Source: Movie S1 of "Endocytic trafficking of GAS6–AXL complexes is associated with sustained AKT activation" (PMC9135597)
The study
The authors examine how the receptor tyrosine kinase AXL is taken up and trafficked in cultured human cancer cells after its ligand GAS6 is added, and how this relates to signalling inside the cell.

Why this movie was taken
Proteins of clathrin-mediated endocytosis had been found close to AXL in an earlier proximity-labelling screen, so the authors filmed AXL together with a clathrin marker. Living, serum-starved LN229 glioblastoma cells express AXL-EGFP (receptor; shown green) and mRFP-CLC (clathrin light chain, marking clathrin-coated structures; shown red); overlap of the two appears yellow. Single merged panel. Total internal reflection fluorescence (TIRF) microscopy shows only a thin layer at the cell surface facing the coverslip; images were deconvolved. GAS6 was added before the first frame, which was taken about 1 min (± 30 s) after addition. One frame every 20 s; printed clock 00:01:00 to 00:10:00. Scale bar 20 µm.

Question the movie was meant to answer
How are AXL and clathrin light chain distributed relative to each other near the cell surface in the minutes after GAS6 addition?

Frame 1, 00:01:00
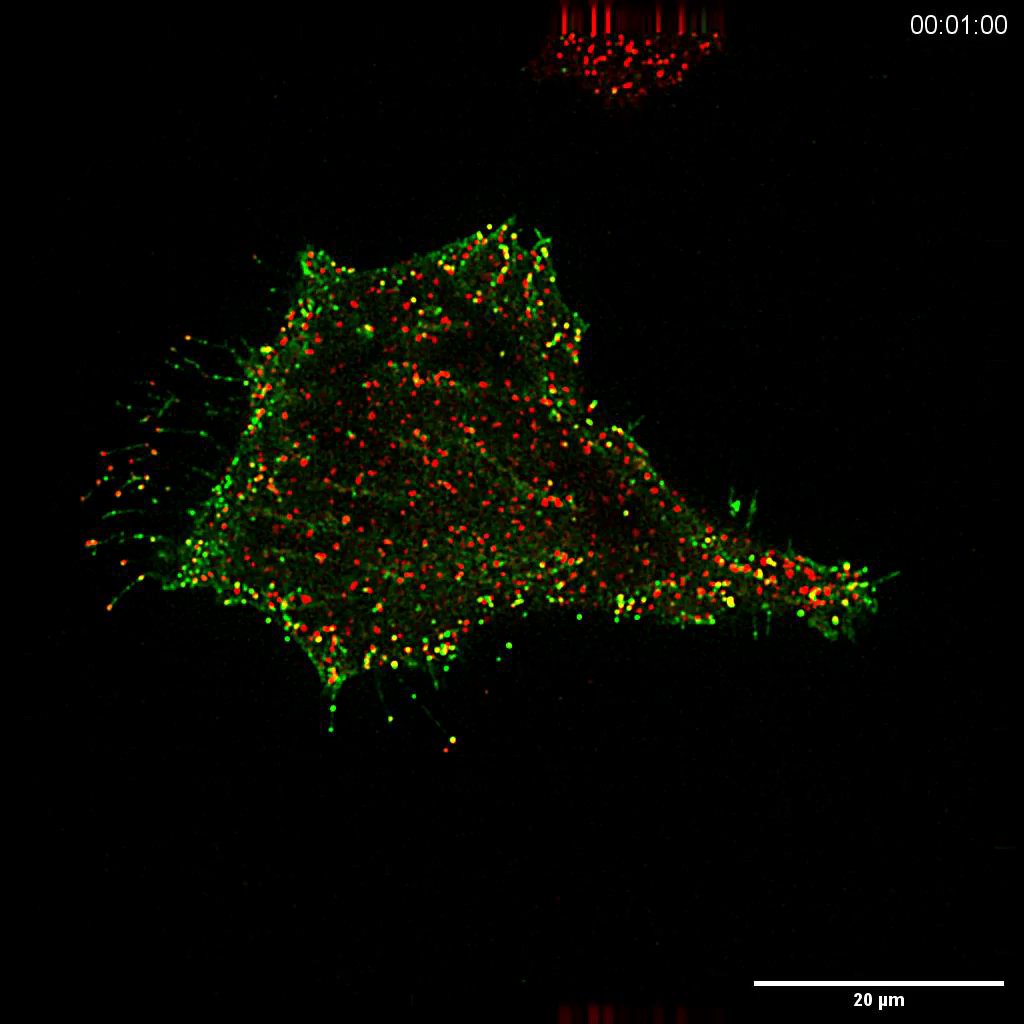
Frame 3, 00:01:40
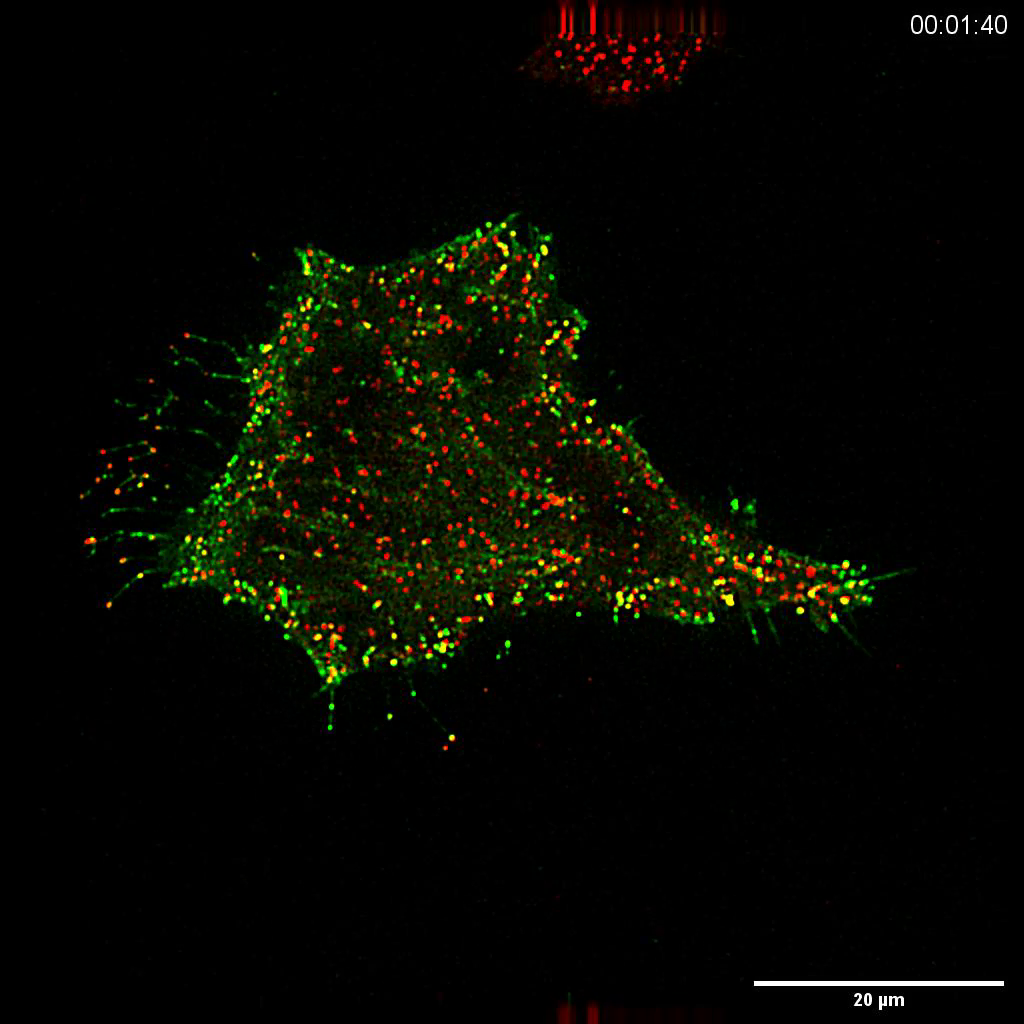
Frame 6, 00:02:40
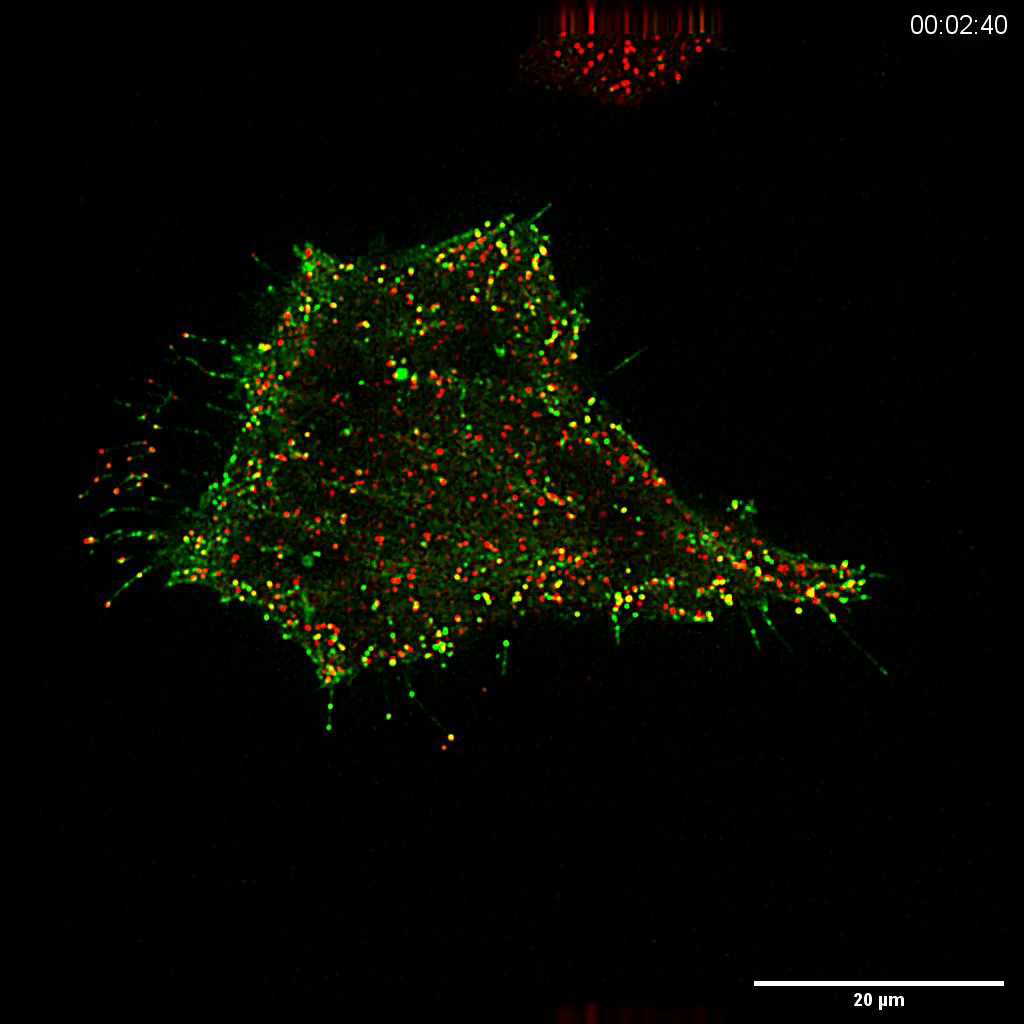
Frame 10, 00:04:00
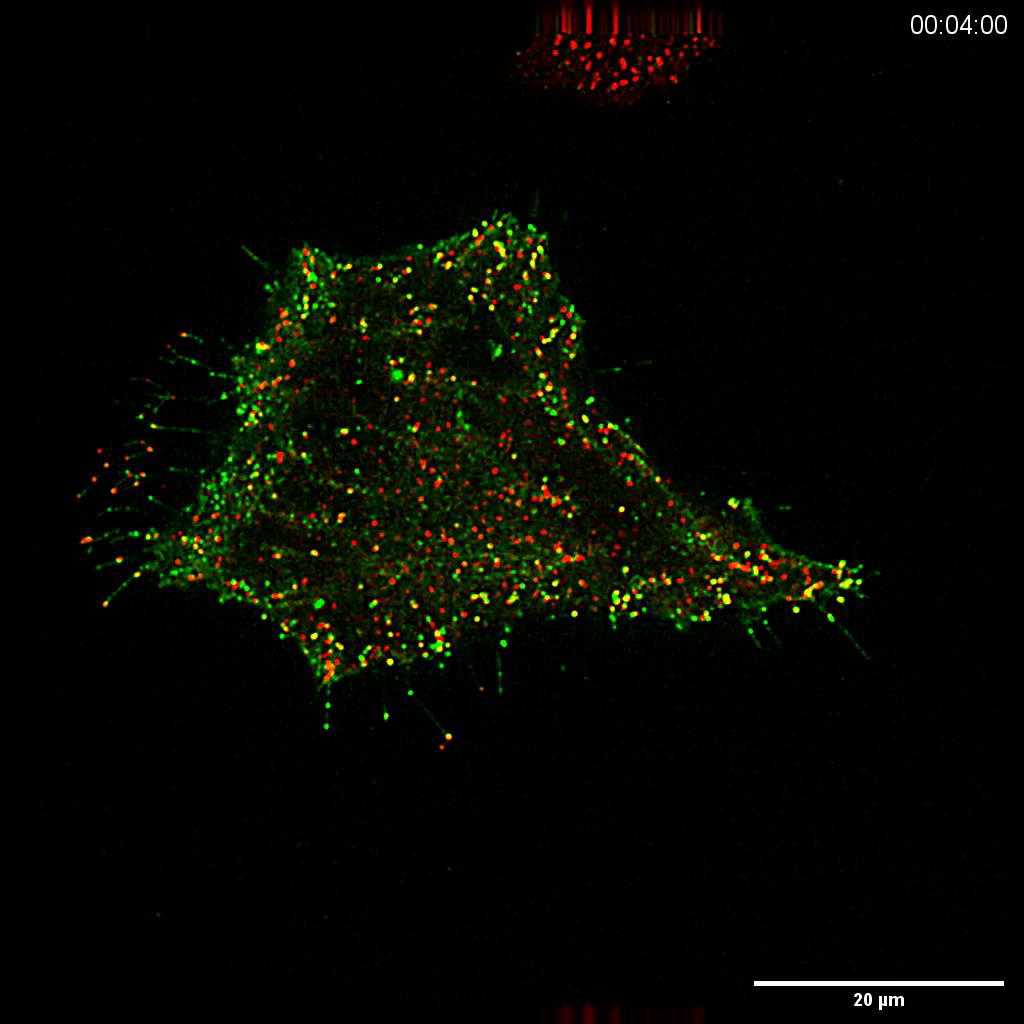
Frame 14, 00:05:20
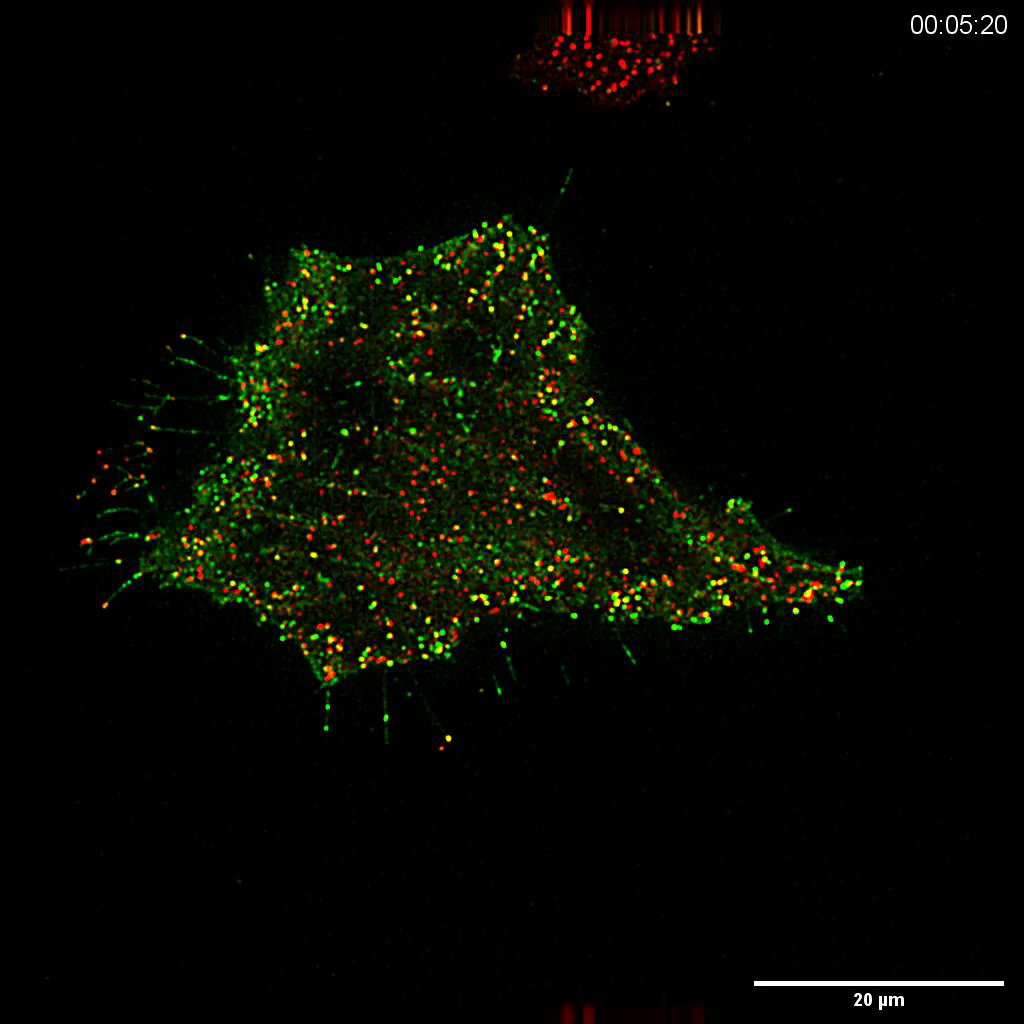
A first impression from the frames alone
AXL at the adherent surface builds up rather than depletes during ten minutes of ligand. Seen: interior AXL puncta more than double (notes), threads are added, and no zone of the underside clearly loses AXL. Established: ligand-driven endocytosis alone would be expected to lower surface receptor. Inference: resupply may match or exceed uptake, by recycling, by biosynthetic delivery, or by AXL diffusing in from the upper surface and being trapped in clusters. Alternatively, AXL endosomes gather just above the membrane, within the TIRF layer. The signal would then be rising because of internalisation rather than despite it.

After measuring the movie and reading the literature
AXL gathers into spots; surface build-up not shown
In the ten minutes after its ligand is added, the receptor AXL gathers into more bright spots under both filmed cells (2 of 2), but total signal deep under the cell rises in only one of them, and nothing in the movies separates receptor on the surface from receptor just inside it.

The decisive question, whether AXL at the cell surface is maintained or gained, cannot be answered from these files: there is no surface-only label, no raw intensity, no inert membrane marker and no unstimulated cell. What follows is one cell in each of two movies.

A receptor that is being swallowed should leave the surface, so the first reader was struck that AXL under this cell seems to increase. Part of that is right. Bright AXL spots deep under the cell increase in both cells, 61 to 155 and 195 to 292, at every threshold tried and after scaling to the diffuse signal. In the second cell most of this is existing spots brightening.

The total tells a different story. Deep AXL rises about 25% in the first cell but is flat in the second, where the signal between spots falls 10%. Whole-footprint AXL falls in neither, so lack of depletion holds in 2 of 2 and deep build-up in 1 of 2. In the first cell nearly all the deep gain lies in spots; the small diffuse rise is matched in red and so is probably focus or scaling. The margin brightens in both cells, but in the first the red channel does too.

What are the spots? More coated structures carry AXL with time, in both movies, as expected of ligand-driven loading. But most late spots lack the marker, and in the first cell it is these that keep increasing. I first took them for moving endosomes because they persist less. Matched for brightness, most of that difference goes: the brightest marker-free spots stay in place for 60 s almost as often as marked ones. They may be stable surface clusters, docked vesicles or a mixture. Changing, clathrin-poor threads are plain by eye in the first cell only, and automatic counts did not establish them. They resemble tubular carriers, which is appearance, not a test.

The paper uses the movies only for colocalisation. Figures 3A and S6A show more double-positive spots at 5 min, uncounted; Figure 2 plots fixed-cell AXL vesicles peaking at 5 min; Figures 8 and 10 support and draw SNX1 recycling. The nearest paper opened, on EGFR in TIRF, also finds adaptor-linked spots rising within minutes while the membrane between them dims.

So this is mostly the expected clustering, seen with another receptor. The thread network is the part worth following, and it rests on one cell.

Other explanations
1. Resupply matching or exceeding uptake (recycling, biosynthesis): about 15% as the main cause. For: whole-footprint AXL does not fall in 2 of 2 cells; the paper supports recycling by SNX1 colocalisation. Against: deep total does not rise in S2; fusion events cannot be resolved at 20 s; biosynthetic delivery untested. 2. AXL endosomes gathering in the TIRF layer: threads in 1 of 2 cells and the paper's AXL vesicle peak at 5 min are for it; stability of bright marker-negative spots is not what freely moving endosomes would give. Surface and internal EGFP are not separated. 3. Supply from the upper surface or edge, then trapping: the edge brightens in both cells, but in S1 red does too; untested. 4. Focus, settling or z correction: accounts for the frame 1-2 jump and probably the S1 diffuse rise; does not account for the deep spots, which rise after scaling to the diffuse level while S1 red spots do not. Red bleaching weakens this control. 5. Deconvolution and display scaling: make absolute totals unusable; cannot be excluded for the 25% deep gain. 6. Uptake with depletion: S2 puncta-free deep signal falls 10%, which bleaching could also give; S1 does not fall.

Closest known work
Nearest: PMC13499156 (opened), live TIRF of EGFR-eGFP with AP-2 after EGF. Same: puncta rise within minutes with adaptor overlap; puncta-free signal falls (about 40% at 15 min), as in S2 (10% by 10 min). Different: receptor; EGFR puncta peak at 5-6 min then decline, AXL spots are still high at 10 min; S1 has no diffuse loss. PMC11188102 (opened): EGF raises EGFR capture in clathrin sites at the ventral membrane, fixed cells; same clustering principle. PMC9135597 (source, opened): AXL vesicle kinetics and SNX1. PMC5589927 (not opened, title and abstract): dopamine receptor internalisation by TIRF. What is left as new: the AXL time course, and threads in one cell. Three AXL searches found no other TIRF kinetics.

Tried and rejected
Endosome identity from low persistence: rejected as proof, since brightness matching removes most of the gap, and early deep spots in S1 show none (0.57 v 0.59). Thread counts: a Sato detector missed visible threads; the line count also responds to puncta and rises in S2 and in red. Two scripts printed no numbers and were rerun (19, 35). A loose mask including background was replaced. Gain measured from frame 1: rejected, frame 1 is dim in both channels. Neighbouring cell as control: red mean 33.9 to 37.2, but it lies in the damaged image edge with almost no green.

